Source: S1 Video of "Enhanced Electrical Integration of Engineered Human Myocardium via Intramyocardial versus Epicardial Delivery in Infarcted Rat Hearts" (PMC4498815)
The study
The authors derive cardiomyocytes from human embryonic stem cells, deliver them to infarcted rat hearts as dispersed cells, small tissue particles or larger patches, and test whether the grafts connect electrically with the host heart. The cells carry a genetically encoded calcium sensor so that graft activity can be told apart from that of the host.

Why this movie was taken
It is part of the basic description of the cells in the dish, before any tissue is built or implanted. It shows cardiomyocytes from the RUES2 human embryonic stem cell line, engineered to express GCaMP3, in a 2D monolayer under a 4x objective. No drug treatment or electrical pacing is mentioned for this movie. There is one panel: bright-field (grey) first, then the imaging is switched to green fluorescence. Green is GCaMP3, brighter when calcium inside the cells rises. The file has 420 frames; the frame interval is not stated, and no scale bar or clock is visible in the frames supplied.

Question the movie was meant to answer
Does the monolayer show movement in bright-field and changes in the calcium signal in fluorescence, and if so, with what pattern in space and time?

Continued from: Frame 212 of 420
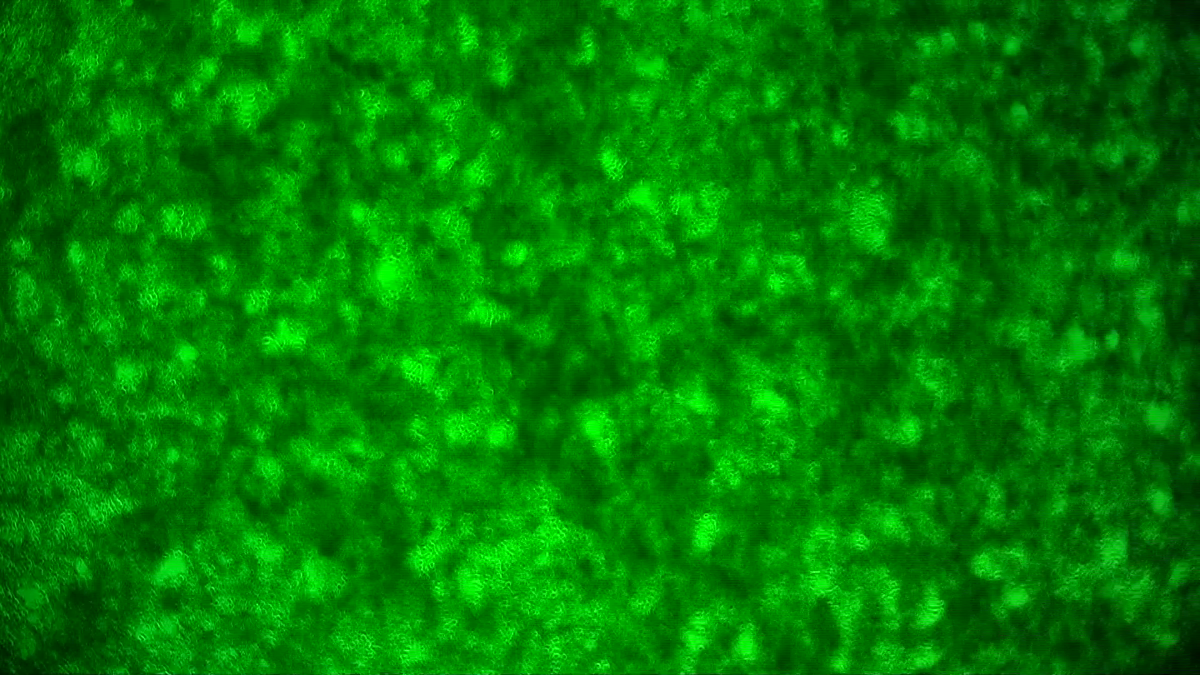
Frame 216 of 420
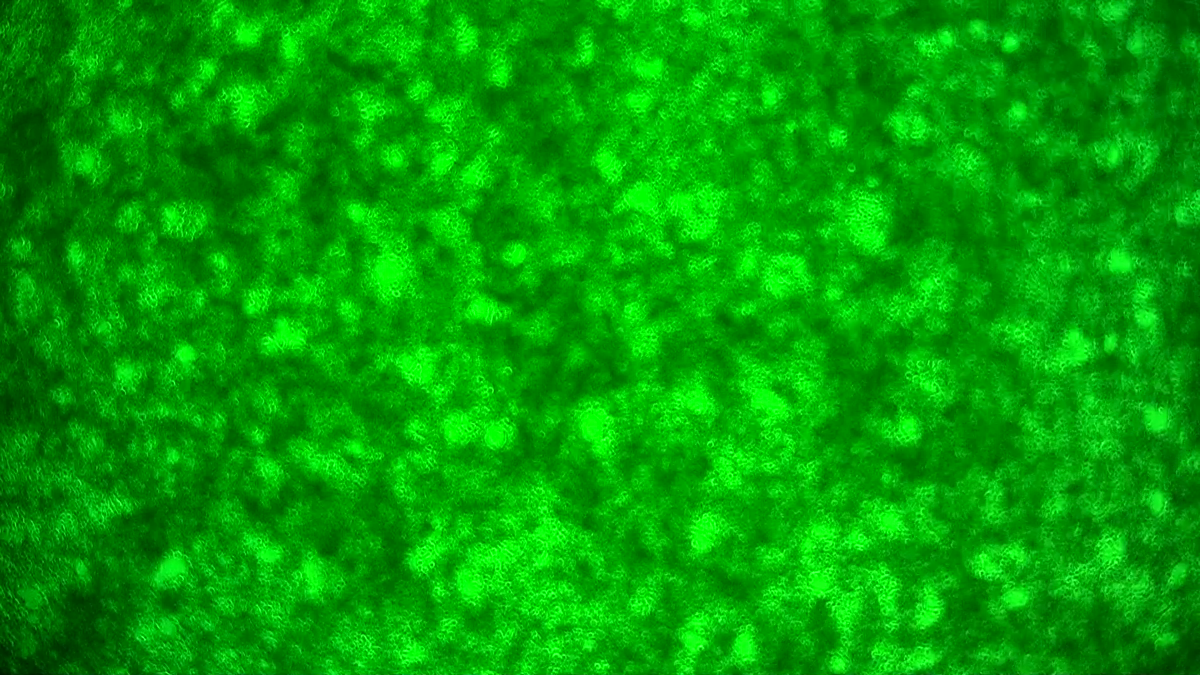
The sheet is still shortening and recoiling in sequence, while the levelling of the signal marks a camera limit and not the peak of a calcium transient. The pattern is now almost identical to the earlier transmitted-light view, and the brightest gaps and thin spots are clipped at full scale, so little further rise could be recorded there. The late gain on the far side completes the filling-in that followed the switch, so it is not calcium release arriving there.

The landmarks continue to move on the established rhythm, close to the displacement expected from the earlier beats. Mechanical activity has therefore run unbroken through the switch. The balance between sarcoplasmic reticulum release and clearance by SERCA and the sodium-calcium exchanger cannot be judged until the lamp light is removed and GCaMP3 alone remains.

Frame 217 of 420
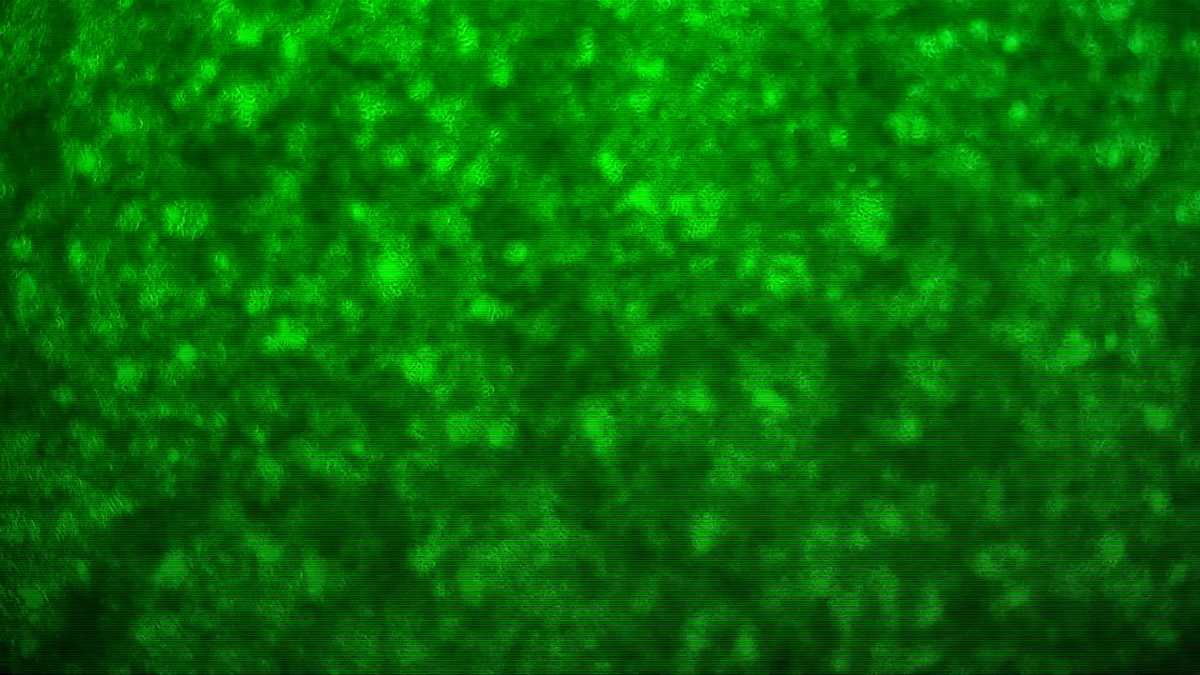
The cells show no calcium decline here, although brightness falls sharply in a single frame. The loss is slight along one edge and deepens steadily, row by row, toward the opposite edge, with fine line-by-line striping that cuts across cells and gaps alike. This is what a camera records when the lamp is turned off during readout. A recovery front would follow the oblique path of the contraction band, and in stem-cell-derived cardiomyocytes generally SERCA and the sodium-calcium exchanger clear calcium over hundreds of milliseconds.

The landmarks are still those of the transmitted-light view, now unclipped, and they sit where the beating rhythm places them. The sheet is therefore contracting as the lamp goes out, and what is being lost is transmitted light rather than GCaMP3 signal.

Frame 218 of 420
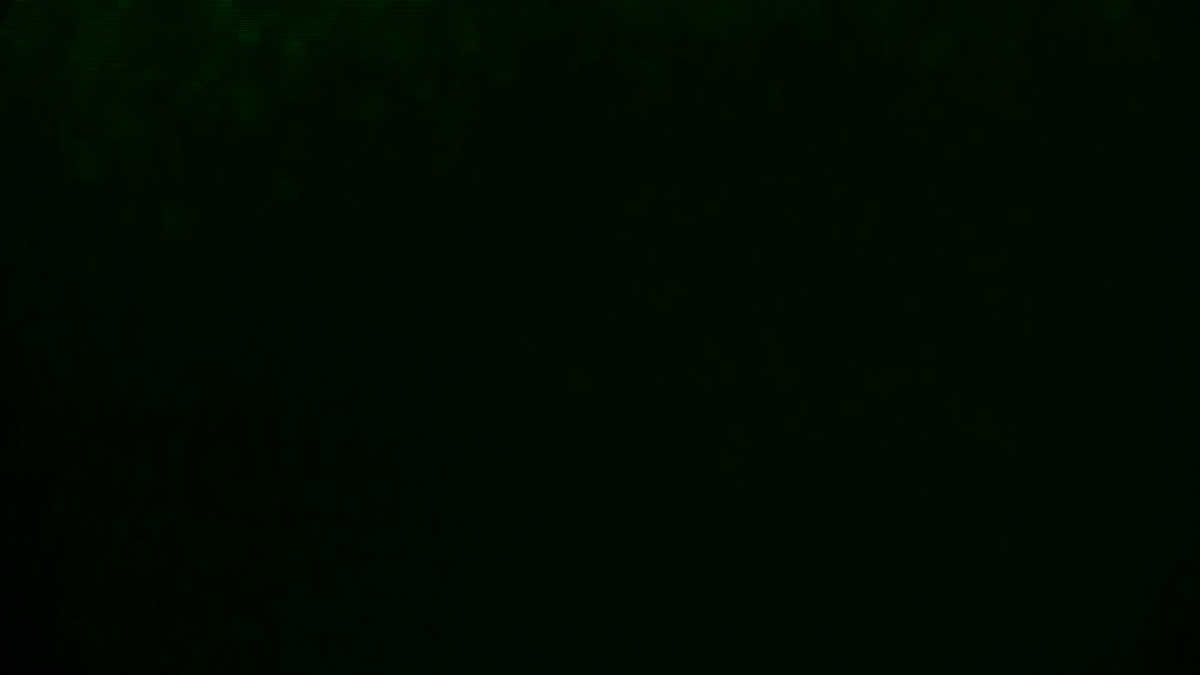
The cardiomyocytes cannot have cleared their calcium this fast; the lamp has gone out. Almost all of the earlier pattern disappears in one frame, including the bright gaps and thin places that were never sensor signal. Only faint remnants of it survive, along the edge that was read out before the light was fully lost. From here the sheet is lit for fluorescence alone.

What remains is a very dim, nearly featureless haze, too weak for cells or transients to be told apart. That fits GCaMP3 seen at a camera exposure still set for the much brighter lamp. Even with calcium returned to diastolic levels, calcium-free GCaMP3 fluoresces weakly, so a low haze does not mean that the sheet has fallen silent. Neither calcium nor contraction can be judged in this frame, but nothing about the lamp should have interrupted the beat.

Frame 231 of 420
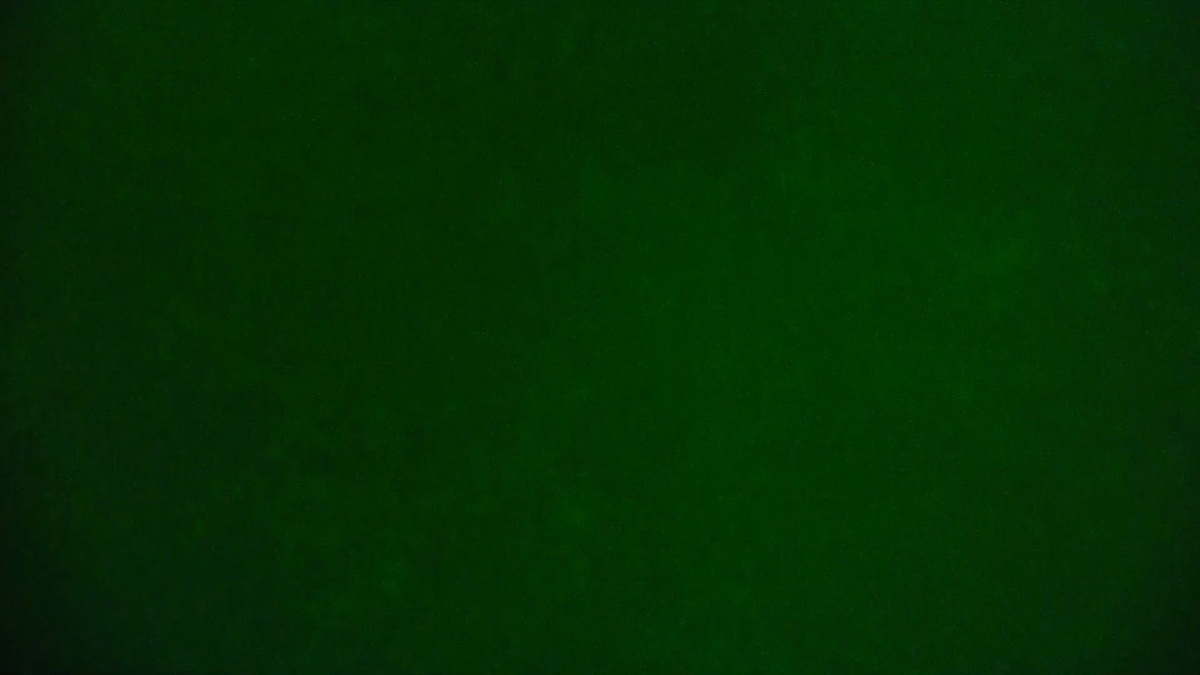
The cardiomyocytes are already sending a calcium wave across the sheet beneath a camera exposure that is still recovering. The overall climb from near darkness raises grain and corners as well, so most of it is gain. Set against that shared rise, however, the relative brightness of regions changes from about frame 222: a band toward the lower left strengthens and advances, while a bright region on the right moves toward the upper right. Their order and pace match the contraction band seen in bright-field, so the travelling calcium signal appears with almost no gap after the beating view.

The haze beneath them is probably resting GCaMP3 glow, out-of-focus light and background, uneven through expression, thickness and illumination. Within each band, an action potential probably admits calcium through L-type channels and triggers sarcoplasmic reticulum release. At this low exposure the changes are faint and single cells cannot be timed.

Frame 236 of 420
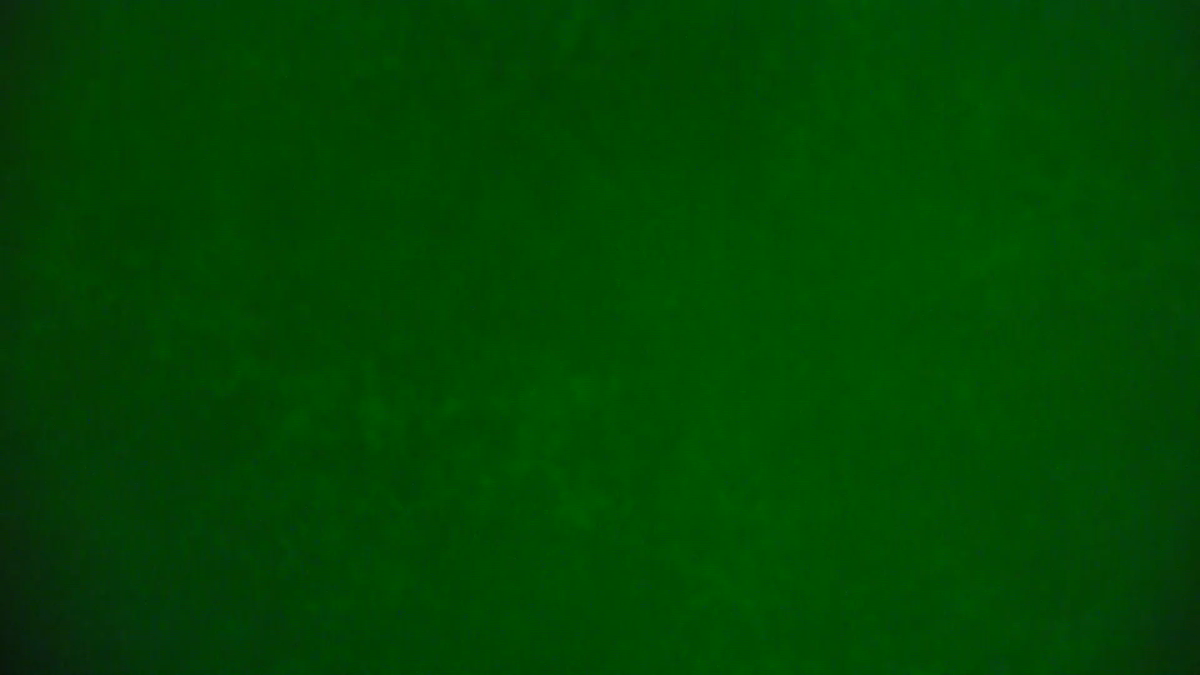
The cardiomyocytes left of centre are raising calcium as a wavefront passes through them. GCaMP3 brightens in small clusters there within about two frames, and fainter patches appear toward the left edge at nearly the same time. Together with patches trailing to the lower centre they form one oblique front, so the left-edge cells are part of the same line and not a later target of leftward spread. On the opposite side an earlier front is moving off toward the upper right, which is why the bright patch there loses prominence.

Gap-junction current is probably bringing successive cells along the front to threshold, each then releasing its own sarcoplasmic reticulum store. The exposure is still climbing, which lifts the whole sheet, but it cannot make one front brighten while another fades. The front keeps the direction and period of the contraction band, so calcium and shortening belong to the same activation.

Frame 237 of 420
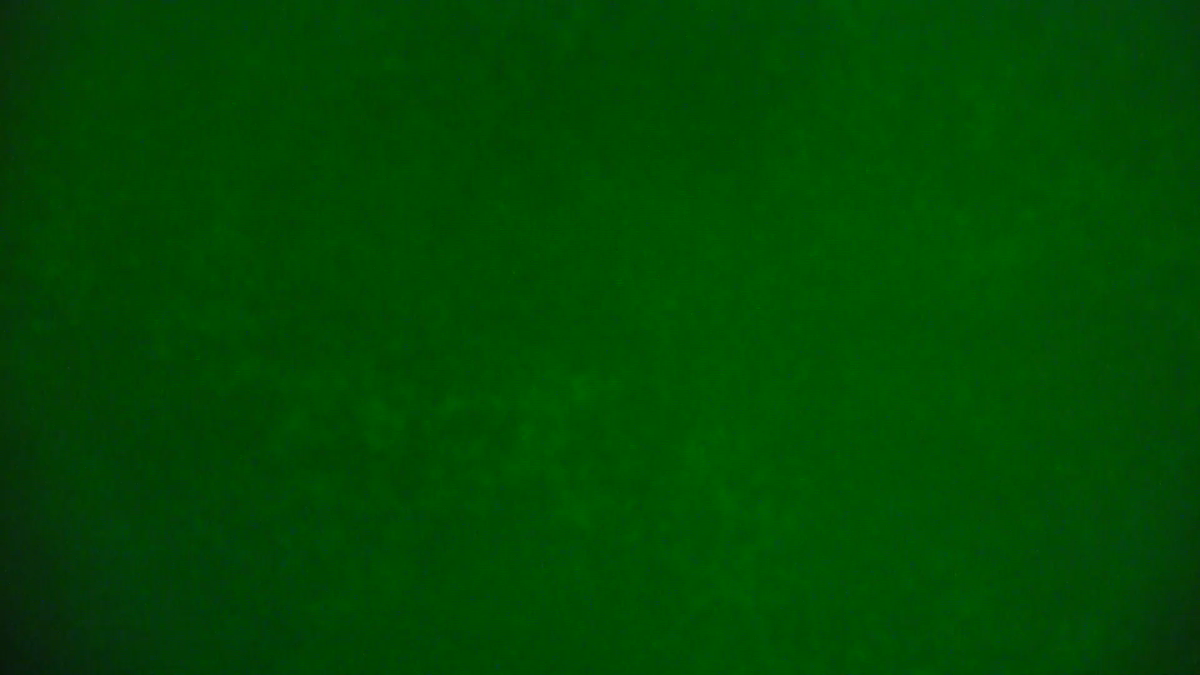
The calcium front shows no readable advance in this one frame. That is expected: a single frame is about one twenty-seventh of the cycle, and at the pace of the wave the front should move only about 50 µm. GCaMP3 stays raised in the clusters left of centre and in the faint patches near the left edge, which lie along the same oblique front. The slight lift at the edge is within the grain and the continuing exposure drift.

The cells along the front probably remain bright because calcium has not yet been cleared and because GCaMP3 responds slowly compared with the action potential. If the front keeps moving toward the upper right, the cells it has crossed should dim while those ahead of it brighten.

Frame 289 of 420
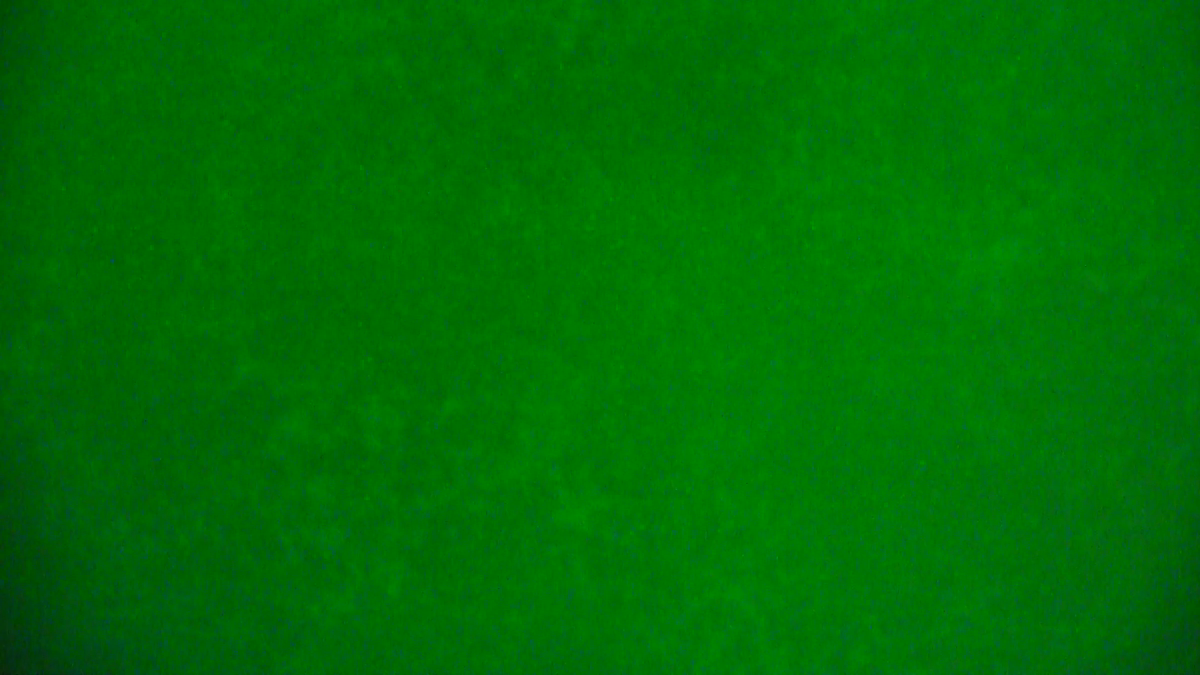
The cardiomyocytes are cycling calcium repeatedly, with different groups taking turns. The clusters left of centre fade by frame 246, reappear at 263, fade again and return at 289. While they are dim, a band from the upper left into the centre brightens (246, 272), and then patches above and below it (254, 280). This recurring order argues against fixed sensor differences. The whole-field brightening up to about frame 260 is separate and is camera gain settling.

Each group probably fires an action potential, releases sarcoplasmic reticulum calcium and clears it, mainly through SERCA and the sodium-calcium exchanger, while gap-junction current excites the next. The frames between these moments show the front moving continuously from the lower left toward the upper right, with a cycle of about 27 frames. That is the period, direction and spacing of the contraction bands in bright-field, so the calcium wave and the beat are probably one event. With no pacing mentioned, a spontaneous pacemaker site or a wave re-entering recovered tissue could each sustain it.

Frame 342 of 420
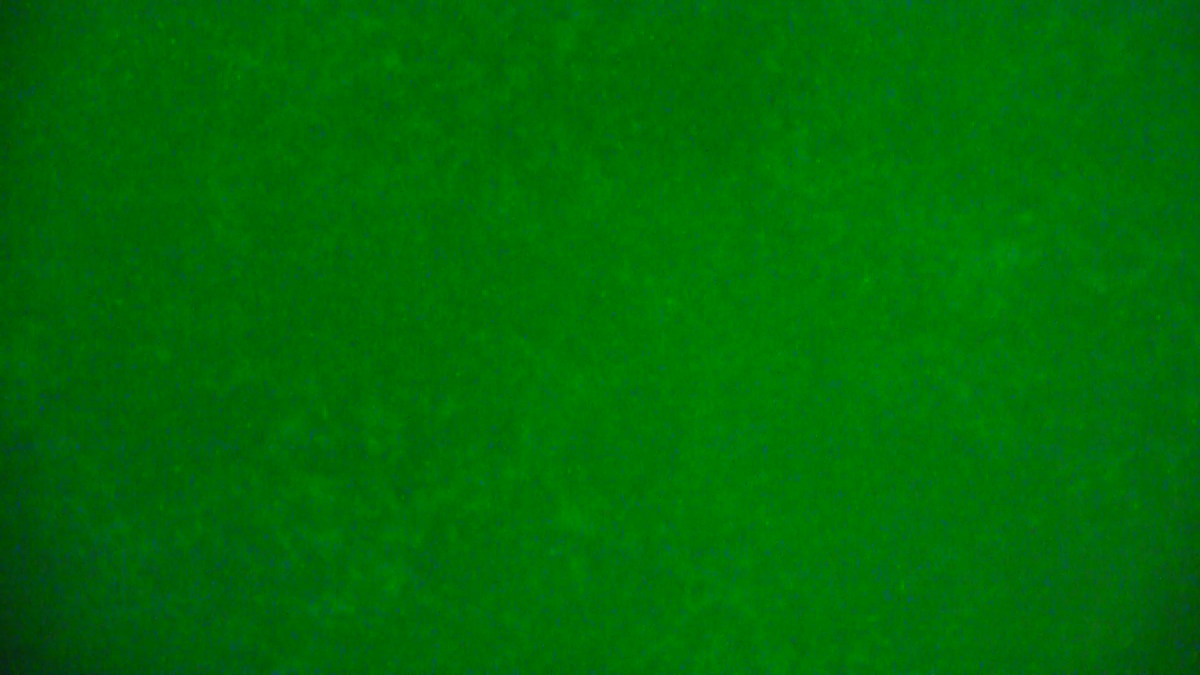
The cardiomyocytes keep up a steady, spatially ordered calcium cycle. GCaMP3 brightens in the clusters left of centre (289), then in a central band (298), then in an arc above it together with cells near the lower left edge (307). The same sequence repeats at 315, 324 and 333, with the clusters bright again at 342. On the right side, bright areas appear in matching positions, so more than one active zone occupies the sheet at once, with dimmer, probably recovering cells between.

These zones are successive wavefronts about 1.4 mm apart at the assumed magnification: each cell group probably releases its sarcoplasmic reticulum calcium, recovers and is re-excited through gap junctions. They travel from the lower left toward the upper right, about 50 µm per frame. Conduction velocity is this spacing multiplied by the beat rate, so one to two beats per second would mean only a few millimetres per second. Other hESC-derived monolayers conduct at about 35 to 120 mm/s (PMC5339708). Poor coupling, immature sodium current or non-myocytes could slow it; re-entry or a regular focus could sustain it.

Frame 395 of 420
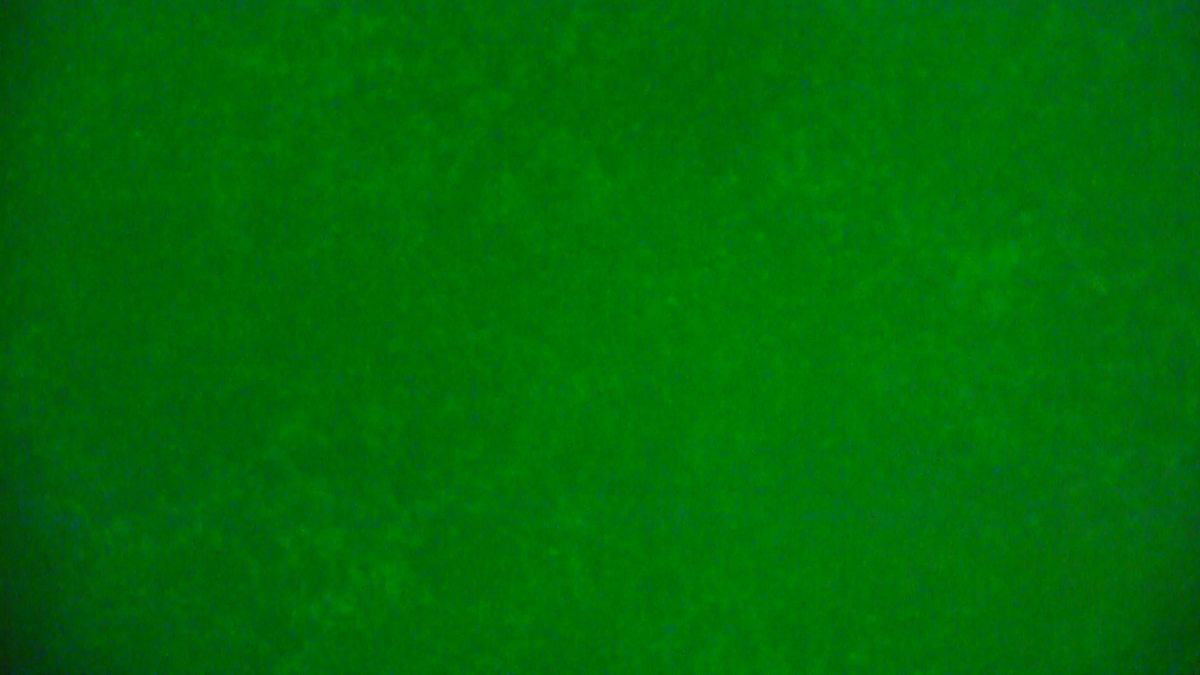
The monolayer completes two more rounds of the same calcium cycle. GCaMP3 brightens in the clusters left of centre (342), then in a band through the centre (351), then in an arc above it (360); the order repeats at 369, 377 and 386, and the lower-left cells are bright again at 395. Cells that brightened have dimmed again before the next front reaches them, so they probably reload the sarcoplasmic reticulum and recover excitability between waves.

The timing is strikingly regular: the fronts stay within a fraction of a frame of a 27-frame clock, and they keep the same oblique course toward the upper right. So constant a route suggests a fixed pacemaker focus or an anchored re-entrant circuit. Wandering re-entry or several competing sites would be expected to shift the pattern from cycle to cycle. The fronts are nearly straight and cross the whole view, so the source lies outside it, and no origin or rotating core is visible to choose between the two.

